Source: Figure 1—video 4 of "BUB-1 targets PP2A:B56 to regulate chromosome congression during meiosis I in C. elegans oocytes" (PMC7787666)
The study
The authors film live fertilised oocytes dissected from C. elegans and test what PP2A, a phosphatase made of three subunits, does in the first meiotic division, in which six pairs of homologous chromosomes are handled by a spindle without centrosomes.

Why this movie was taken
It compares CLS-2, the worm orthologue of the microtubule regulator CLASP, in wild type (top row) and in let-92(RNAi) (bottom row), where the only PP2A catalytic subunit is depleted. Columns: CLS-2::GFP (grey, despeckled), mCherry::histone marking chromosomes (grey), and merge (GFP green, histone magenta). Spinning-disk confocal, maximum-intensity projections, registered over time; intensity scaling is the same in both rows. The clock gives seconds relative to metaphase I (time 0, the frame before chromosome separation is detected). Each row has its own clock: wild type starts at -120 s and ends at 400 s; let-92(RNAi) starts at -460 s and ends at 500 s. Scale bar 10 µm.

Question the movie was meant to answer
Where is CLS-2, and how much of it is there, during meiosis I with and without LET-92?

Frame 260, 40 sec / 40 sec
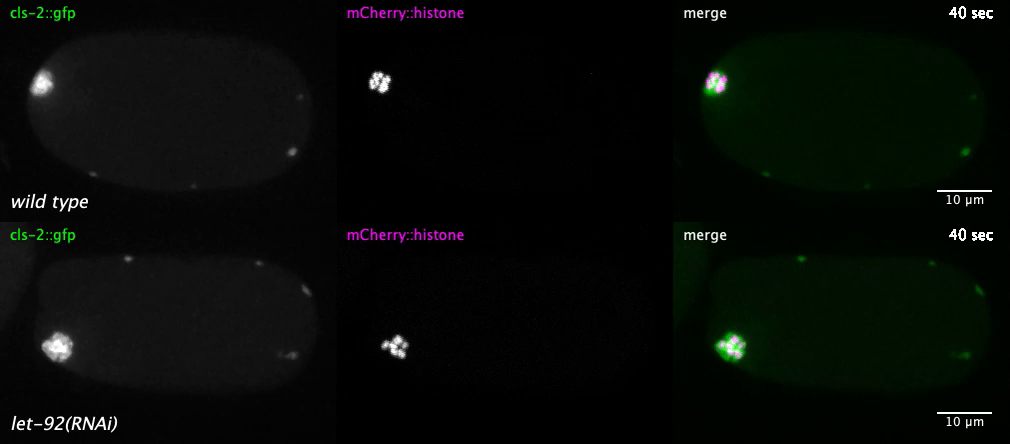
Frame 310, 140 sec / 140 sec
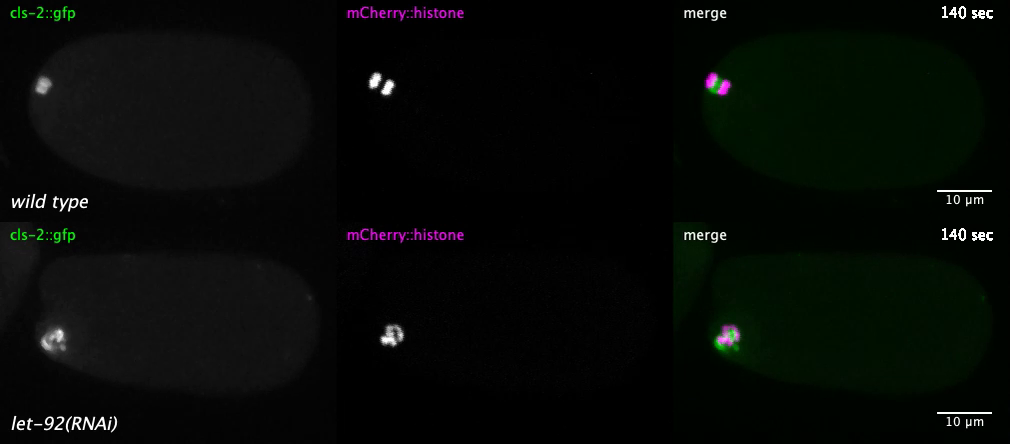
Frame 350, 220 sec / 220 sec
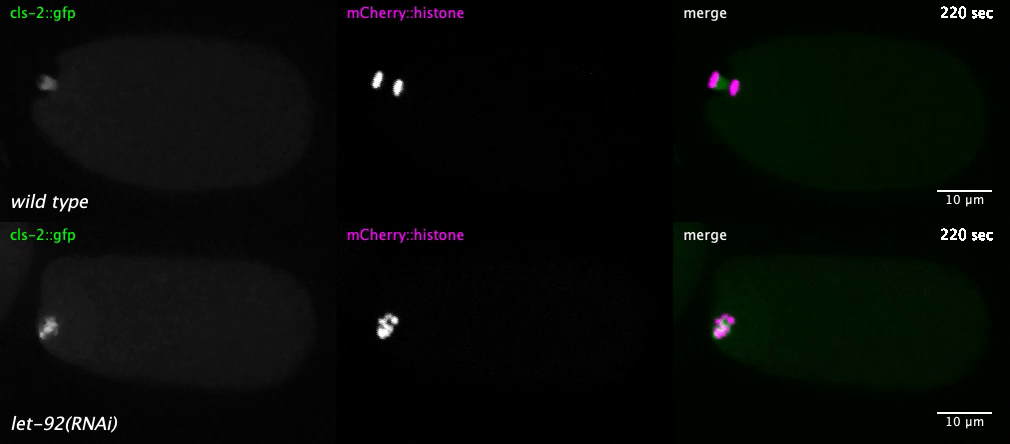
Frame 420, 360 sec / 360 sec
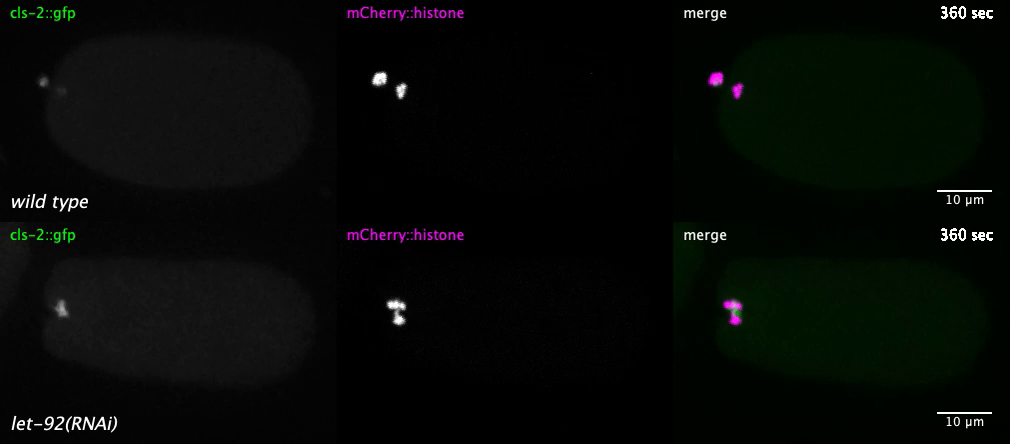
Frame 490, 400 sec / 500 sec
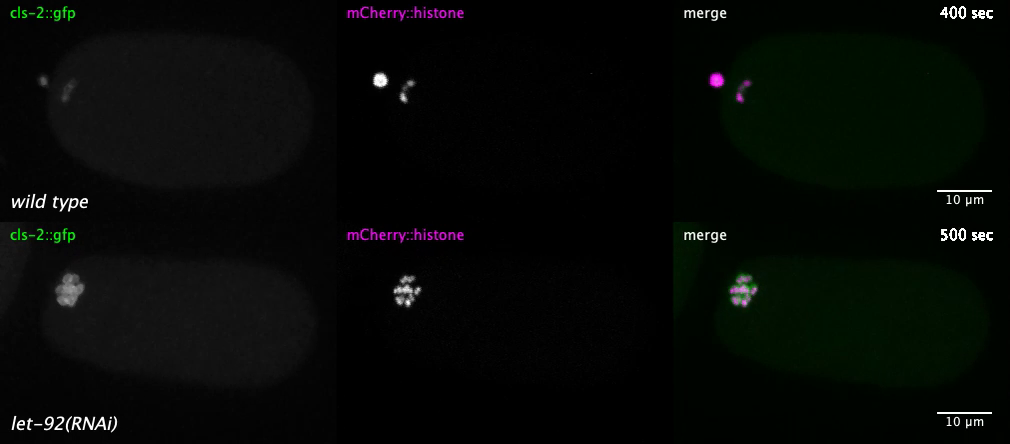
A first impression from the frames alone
Late, bridged separation opens along the cortex and then reverses. Seen: after staying in one mass through the time wild type segregates, the chromosomes open from about 300 s into two unequal groups joined by histone-positive material with CLS-2 along it. They draw together again by 420-440 s. Known: anaphase in wild-type oocytes is one-way. Inference: a weak midzone pushes briefly and the groups spring back when CLS-2 declines, because homologues are still linked or chromosomes are trapped in the midzone. The direction parallel to the cortex suggests the spindle axis never rotated.

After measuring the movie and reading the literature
Failed chromosome split reopens and closes without PP2A
In one of four filmed worm eggs lacking the phosphatase PP2A, the chromosome mass narrowed late into two joined, unequal groups and filled in again at about the time a small membrane notch beside it disappeared; what caused this was not tested.

Tests this reading needs but could not be run come first: no z-stack, no membrane marker and no manipulation is available, so the cause of the movement is untested.

The event itself is in the pixels, in 1 of 4 let-92(RNAi) oocytes. The unaligned chromosomes stay in one lobed mass through wild-type segregation. From about 300 s the mass thins into two unequal groups; the neck is narrowest at 360 s (valley 0.30 of the smaller peak, centroids 2.6 µm apart) and has filled by 420-440 s (0.70; 2.0-2.2 µm). Wild type on the same measure reaches zero by 160 s and stays there. The movement is small, the groups never part, and a shallower dip occurred at 160-180 s (0.45), so this is the deepest of at least two openings. The projected histone sum dips about 13% at the widest point and recovers, so tilt may contribute.

The first reader's mechanism is only partly supported. CLS-2 lies in and around the neck, though its peak sits about 1 µm to one side at 340-360 s, and the axis is roughly parallel to the cortex. CLS-2 falls throughout the opening and rises from 420 s on closure, the opposite of recoil on decline. By 480-500 s CLS-2 shells surround many bodies, which looks like meiosis II prometaphase (inference).

A notch beside the mass, 0.4-0.9 µm deep, is measurable at 300-400 s and gone at 420 s. In cls-2 mutants late separation was tied to an ingressing furrow (PMC7571700). A furrow may therefore have helped here, but it is shallow, about 2 µm from the chromosome axis, lines up with the neck only from 360 s, is accompanied by other notches, and is absent at the earlier dip. I put it at 0.3. Failed anaphase and re-gathering for meiosis II is safer, at 0.8.

The other three let-92(RNAi) oocytes show 3 of 3 partial late stretching but 0 of 3 the full sequence. Two films end early; the securin oocyte was filmed throughout and did not open.

The source paper prints this oocyte at 320, 420 and 500 s, notes that two masses are sometimes visible and reports 15% extrusion. It does not discuss the reversal. Rejoining after failed extrusion is known from Ran-GEF depletion (PMC11222656). What remains new is one timed example. Histone with a membrane marker in let-92(RNAi), in z-stacks, would decide.

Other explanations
(a) First reader: weak midzone pushes, groups spring back when CLS-2 declines. For: CLS-2 in and around the neck; central-spindle pushing is established. Against: CLS-2 falls while the mass opens and rises when it closes; its peak is off the neck at 340-360 s. Pushing 0.35; spring-back on CLS-2 decline 0.1.
(b) Homologues still linked. For: joined neck. Against: securin loss is normal (Fig 1I). Untested: cohesin not imaged, body count indecisive. 0.25 as a contributor.
(c) Rotation or tilt in projection. For: the mass drifts, the axis turned from about 140 to 85 deg by 340 s, only partial projections, and the histone sum dips 13% at the widest opening. Against: the in-plane axis is steady while the neck fills at 400-420 s. 0.25 as main cause.
(d) Closing is simply meiosis II spindle assembly drawing chromosomes in. For: CLS-2 rise at 420 s. 0.5 for the closing half; compatible with the best explanation.
(e) Ordinary shape fluctuation of a collapsed mass. For: the 160-180 s dip, small distances, and the securin oocyte's elongation without a neck. Against: the late dip is deeper and held for about four time points (340-400 s). 0.25.
(f) Bleaching, saturation or frame artefact: below 0.03.

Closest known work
Nearest: PMC7571700 (passages read): cls-2 oocytes fail to segregate, late separation is seen only with an ingressing furrow that appears to push chromosomes apart, and furrows often retract. Same: failed anaphase, late separation, retracting furrow. Differs: here PP2A is depleted and CLS-2 is present. PMC11222656 (passages read): after Ran-GEF loss, polar body-bound chromosomes merge into the metaphase II spindle. Same: rejoining after failed extrusion. Differs: normal metaphase I spindle and real separation first. PMC10329006 (passages read): CLS-2-dependent central-spindle pushing. PMC10156168 (passages read): PLK-1; no reversal in the passages read. PMC10569601: search abstract only. Left as new: only the time course of one reversal in one PP2A-depleted oocyte and its timing against CLS-2 and a cortical notch.

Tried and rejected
Bleaching or sustained loss from the projection. Spring-back on CLS-2 decline (timing opposite). Body count as proof of homologue separation (10 at 500 s, 8-10 early). Wild-type end-to-end extent in a check was invalid after the split (only the largest object kept); replaced by a check. Notch detector value at 140 s discarded (merged with another region); the same detector finds the wild-type polar body furrows (about 1-2 µm at 200-400 s). A securin-oocyte repeat was looked for and not found.

